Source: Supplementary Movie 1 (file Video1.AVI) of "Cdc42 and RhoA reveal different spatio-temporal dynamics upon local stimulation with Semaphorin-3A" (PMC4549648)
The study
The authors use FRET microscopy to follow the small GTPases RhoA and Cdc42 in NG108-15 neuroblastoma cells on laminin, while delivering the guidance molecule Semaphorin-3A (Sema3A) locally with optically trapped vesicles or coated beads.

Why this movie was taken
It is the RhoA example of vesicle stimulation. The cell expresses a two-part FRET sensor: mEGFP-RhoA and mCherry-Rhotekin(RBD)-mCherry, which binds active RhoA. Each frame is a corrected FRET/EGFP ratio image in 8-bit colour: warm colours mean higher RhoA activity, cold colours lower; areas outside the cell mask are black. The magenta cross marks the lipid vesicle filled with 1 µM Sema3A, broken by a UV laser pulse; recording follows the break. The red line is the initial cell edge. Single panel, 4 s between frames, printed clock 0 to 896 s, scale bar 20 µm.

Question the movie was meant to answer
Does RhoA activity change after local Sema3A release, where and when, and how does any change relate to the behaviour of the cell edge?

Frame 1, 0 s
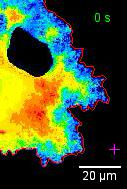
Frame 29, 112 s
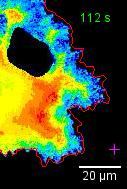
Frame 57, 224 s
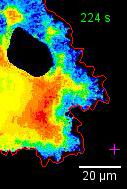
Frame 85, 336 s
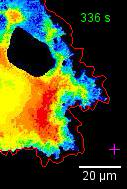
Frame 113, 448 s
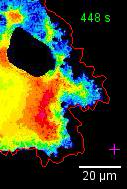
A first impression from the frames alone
The starting RhoA ratio map largely predicts which parts of the growth cone survive. Seen: the final side of the lower lobe lies close to where the border between low and intermediate activity lay at 0 s. The final stalk of the upper lobe follows the intermediate-activity streak already present at 0 s, and two intermediate-activity patches on the flank keep cytoplasm around them. Most of the lost area was low-activity lamella. Exceptions: the low head of the upper lobe and a low sheet beside the masked region survive. Inference: a pre-existing thick, cross-linked or well-adhered domain may decide where retraction stops, with Sema3A or RhoA only triggering loss of the thin periphery. Thickness could produce both the ratio pattern and survival.

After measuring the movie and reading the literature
Cold RhoA rim goes first because it's outermost
In one filmed nerve-like cell exposed to a repellent, the low-RhoA rim disappears first, but over the whole cell a spot's distance from the edge predicts its loss better than the starting RhoA map, although one lobe taken alone favours the map.

Two limits come first. There is one RhoA movie, so everything here is one cell. The reader's proposed check against EGFP intensity, thickness and adhesion cannot be run, because only the coloured ratio is supplied.

After Sema3A release the cell retracts over 15 minutes. The reader saw that the cold, low-RhoA rim is lost and the warm body stays. That is broadly right: 24% of the coldest starting pixels survive, against 97-99% in the two warmest bins, and 71% of the lost area was cold.

Does the map say more than "the outside goes first"? Over the whole cell, hardly. Edge distance scores AUC 0.913, ratio 0.830, both 0.914, and distance is ahead at 12 of 12 time and threshold settings. On held-out stretches of edge, distance scores 0.86 and ratio 0.70. At matched distance the ratio-survival correlation is 0.12 (p 0.19); the same test readily finds a simulated ratio effect of 20% weight.

The result is not uniform. By region, distance is ahead in 24 of 36 settings, ratio in 8 and 4 are ties. In the lower lobe ratio beats distance on held-out edge (0.912 v 0.860), but distance from edge and vesicle together reach 0.988 and ratio adds nothing. Local matched-distance correlations of about 0.5 in the two lobes are borderline and uncorrected, and the flank has the opposite sign.

The reader's examples are mixed. The upper-lobe streak lies on the lobe midline over its middle part, but near the base the final stalk lies below it. Two of two flank patches survive no better than cold cytoplasm at similar distance. In three of four lower-lobe bands the border moves inward with the edge; in one it holds and the edge slows there. Loss continues in three of three regions at the end, so no general stopping line was seen.

Movie 2, with a Cdc42 sensor, gives the same ranking, though its source side has a weak matched-distance trend (0.35, p 0.08). In the paper's unstimulated RhoA cell the relation is reversed: a warm edge retracts and the cold tip advances. High RhoA is therefore not protective in general.

Seen: outside-in loss of a cold rim. Untested: why the rim is cold and what holds the centre. Loss of the periphery around an attached centre is already described in this cell line (PMC3705140). The source paper shows this cell in Fig. 5 without using its first map as a predictor. The finding is ordinary geometry with a small local remainder.

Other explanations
1. A pre-existing thick, cross-linked or adhered domain stops retraction (the reader's). For: one of four lower-lobe bands where the edge slows at a fixed border; lower-lobe and upper-lobe correlations. Against: the border moves in three of four bands, flank patches give no protection in 2 of 2, loss continues in 3 of 3 regions. Adhesion and thickness not imaged. About 12% as a contribution beyond geometry.
2. Thickness or low signal shapes the ratio map. For: Fig. 5A EGFP and mCherry are bright in the body, almost invisible in the lamella; PMC8418531 shows false ratio gradients at thin edges. Against: in Fig. 2 a warm edge and a cold nucleus-like area occur in another RhoA cell, so ratio does not simply follow thickness. Untested; about 50% as a contributor, compatible with the best explanation.
3. Mask shrinkage by bleaching. For: masks threshold EGFP. Against: Movie 2 protrudes in places and DIC shows retraction. About 5% as main cause.
4. Distance from the vesicle. For: distance + source reaches 0.988 in the lower lobe and 0.95-0.96 in Movie 2, held-out. Against: weak over the whole RhoA cell (0.722), and including it worsens whole-cell held-out prediction (0.77-0.79). About 35% as a local secondary factor.

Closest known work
PMC3705140 (Rauch 2013; passages read) is nearest: same cell line. Lamellipodium loss is common to all collapse types; in type II (11 of 25) the central domain stays attached and spread while the periphery is lost, with adhesion proposed as the reason. Differs: actin and microtubule labels, no RhoA map, no per-pixel prediction. Left as new here: only the test that the starting RhoA map adds little beyond edge distance, in one cell.
PMC8418531 (passages read): noise and background errors create false ratio gradients at thin edges; not growth cones.
PMC4766498 (passages read): Rho GTPase activity during driven edge motion in fibroblasts; no starting map predicting survival in the passages read.
PMC4549648 (source, opened): see above.

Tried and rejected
- Sector retraction depth v cold-rim width: rho 0.64, p 0.02; 0.46 after dropping end sectors and controlling for sector area, -0.32 after also excluding the bare lower-left border. Not used as support.
- Mean ratio near the edge v depth: rho 0.02; source distance v depth: 0.03.
- One call failed on a missing library and was rerun.
- Best single threshold: ratio beats distance in balanced accuracy in the lower (0.889 v 0.863) and upper lobe (0.752 v 0.735), loses over the whole cell (0.780 v 0.831) and flank (0.635 v 0.740).
- EGFP intensity could not be tested (thumbnail only). BSA control exists only as stills.

